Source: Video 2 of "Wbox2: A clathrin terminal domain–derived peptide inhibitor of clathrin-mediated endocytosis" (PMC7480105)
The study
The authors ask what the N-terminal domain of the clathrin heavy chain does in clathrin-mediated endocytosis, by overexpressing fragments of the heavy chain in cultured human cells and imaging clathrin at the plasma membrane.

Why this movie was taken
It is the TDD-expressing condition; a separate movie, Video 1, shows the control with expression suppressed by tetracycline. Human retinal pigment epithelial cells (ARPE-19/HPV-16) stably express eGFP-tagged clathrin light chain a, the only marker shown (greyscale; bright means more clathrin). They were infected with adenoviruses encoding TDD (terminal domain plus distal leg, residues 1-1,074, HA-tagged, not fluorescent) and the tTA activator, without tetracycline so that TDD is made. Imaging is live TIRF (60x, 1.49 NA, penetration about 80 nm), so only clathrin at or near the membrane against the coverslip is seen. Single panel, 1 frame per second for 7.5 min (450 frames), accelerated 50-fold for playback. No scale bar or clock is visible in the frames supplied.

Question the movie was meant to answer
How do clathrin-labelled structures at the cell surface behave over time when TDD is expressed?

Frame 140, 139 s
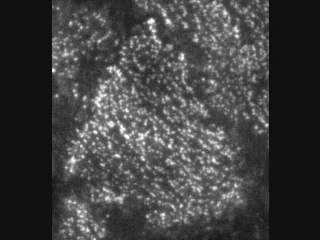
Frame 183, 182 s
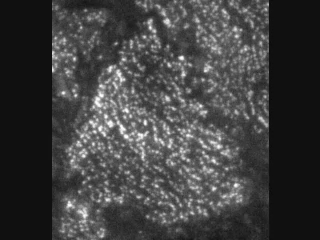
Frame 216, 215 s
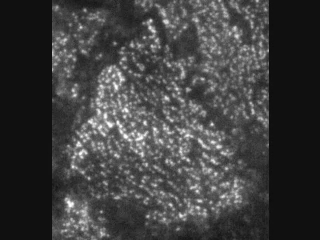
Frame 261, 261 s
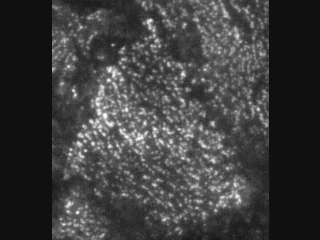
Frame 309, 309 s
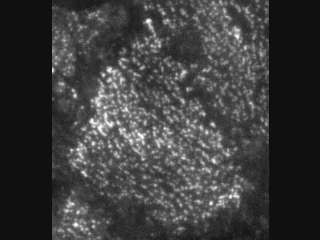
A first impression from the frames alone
The longest-lived clathrin sites lie along one contour bounding two surface domains. Seen: the hook, streak and cluster, followed separately in the notes, form a scalloped line, clearest at about 180-260 s. Above it puncta are dense and bright; below it they are sparser and dimmer. A brightness step near the same level remains at 411-450 s. Inference: this may be a boundary between membrane domains, such as the margin of an overlapping cell, a lamella border or an adhesion belt. Persistence there would then reflect local architecture, and only partly TDD. Long-lived spots could inflate the TDD-versus-control difference if only one cell has such a border.

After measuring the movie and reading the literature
Clathrin brightness border real, long-lived sites not concentrated there
In the one cell where it was seen, a lasting line divides brighter from dimmer clathrin spots, but spots on the line were not found to last longer than spots elsewhere in that cell.

One cell, one line. What the line is cannot be tested here, because the movie has no membrane, actin or adhesion marker, and the same cell was not filmed without TDD.

The first reader saw a scalloped line across the central cell, brighter clathrin spots above it and dimmer ones below, and proposed that the longest-lived sites sit on it. If so, local architecture rather than TDD might hold clathrin in place.

The line is real. Brightness falls by 19-31% within ten pixels below it in 7 of 7 time windows. Half of the eight columns measured hold the step within four pixels; the others move by 8-20. Drift, saturation and repeated frames do not explain it. It is mainly a step in brightness: spot number changes little, while spot amplitude and background each drop by about 30%. Greater membrane height or smaller coats could do this.

The claim about longevity is not supported. The 38 sites within six pixels of the line lasted a median of 192 s, against 227 s elsewhere. None of 18 shifts and widths of the band gave a significant difference, nor did matching for amplitude and crowding. Without tracking, correlation over 120 s was 0.699 on the line and 0.699 on average at random placements.

Some results lean the other way. Fixed-position persistence of interior sites is slightly higher on the line, not significantly. Raw correlation is higher there than in the rest of the cell, but peaks 10-15 pixels above. The hook scores 0.79, no more than its contrast predicts. Injected frozen bands set the limits: the fixed-position test detects a 30% effect, tracking only 50%. A modest excess remains possible.

The likely reason the line caught the eye is brightness. Brighter spots are followed for longer in 5 of 5 movies, and the line carries brighter spots. Whether bright spots are truly more stable, or only seen for longer, is untested.

Cutting out up to 25 pixels around the line lowers the 120 s correlation from 0.667 to 0.641, still above 0.465 in the single control movie. So this line does not make the difference between those two movies. Persistence did not rise with intensity steps in either TDD movie, but did weakly in both controls.

The paper reports static structures under TDD and, in the passages and figures opened, does not mention the border. Long-lived bright plaques on the adherent surface are known from Saffarian 2009. What is left is an unexplained brightness border in one cell.

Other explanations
Rivals to the persistence reading:
1. A real border (overlap, lamella, adhesion belt) that stabilises coats locally: about 10%. For: sharp line, hook 0.79, weak trends. Against: no significant excess by tracking, fixed-position or correlation tests, 18 of 18 placements null. Modest effect not excluded.
2. A broad difference between zones (upper zone more stable), not the line: about 15%. For: correlation peaks 10-15 px above and is lower below. Against: site lifetimes equal above and below; upper zone is brighter.
3. Drift, bleaching, focus or splicing: under 5%.

Cause of the step (separate question, untested):
a. Structural or height border: about 55%. For: background and amplitude fall together. Against: no marker.
b. Regional coat size at equal height: about 40%. For: amplitude falls at similar spot number. Against: background also falls.
c. Uneven illumination: about 5%. Against: scalloped over a few px, parts move.

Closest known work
Nearest: PMC2731173 (Saffarian 2009; opened): bright, long-lived plaques on the adherent surface, unlike short-lived pits. Same: brighter spots last longer. Differs: no TDD; no line between zones in passages read.
PMC10225744 (2023; opened): bright, long-lived flat lattices coincide with integrin alphaVbeta5 reticular adhesions. Differs: adhesion marked there, not here.
PMC7480105 (source; opened): static structures under TDD; no contour analysis.
PMC6148028 and PMC5511353: search results only, not opened.
Left as new: only an unexplained brightness border in one cell.

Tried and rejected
Tracking against signed distance at 5 time points, amplitude/density regression, random placements, interior-only and matched tests, fixed-position occupancy and run, local correlation, 18 shifts and widths of the line, and injected frozen bands: no significant enrichment. Amplitude-adjusted tracking gives a deficit on the line at 5 of 5 time points (residual -0.19 to -0.42, p 0.001-0.05); not claimed, because fixed-position tests lean the other way and crowded bright spots may swap tracks.

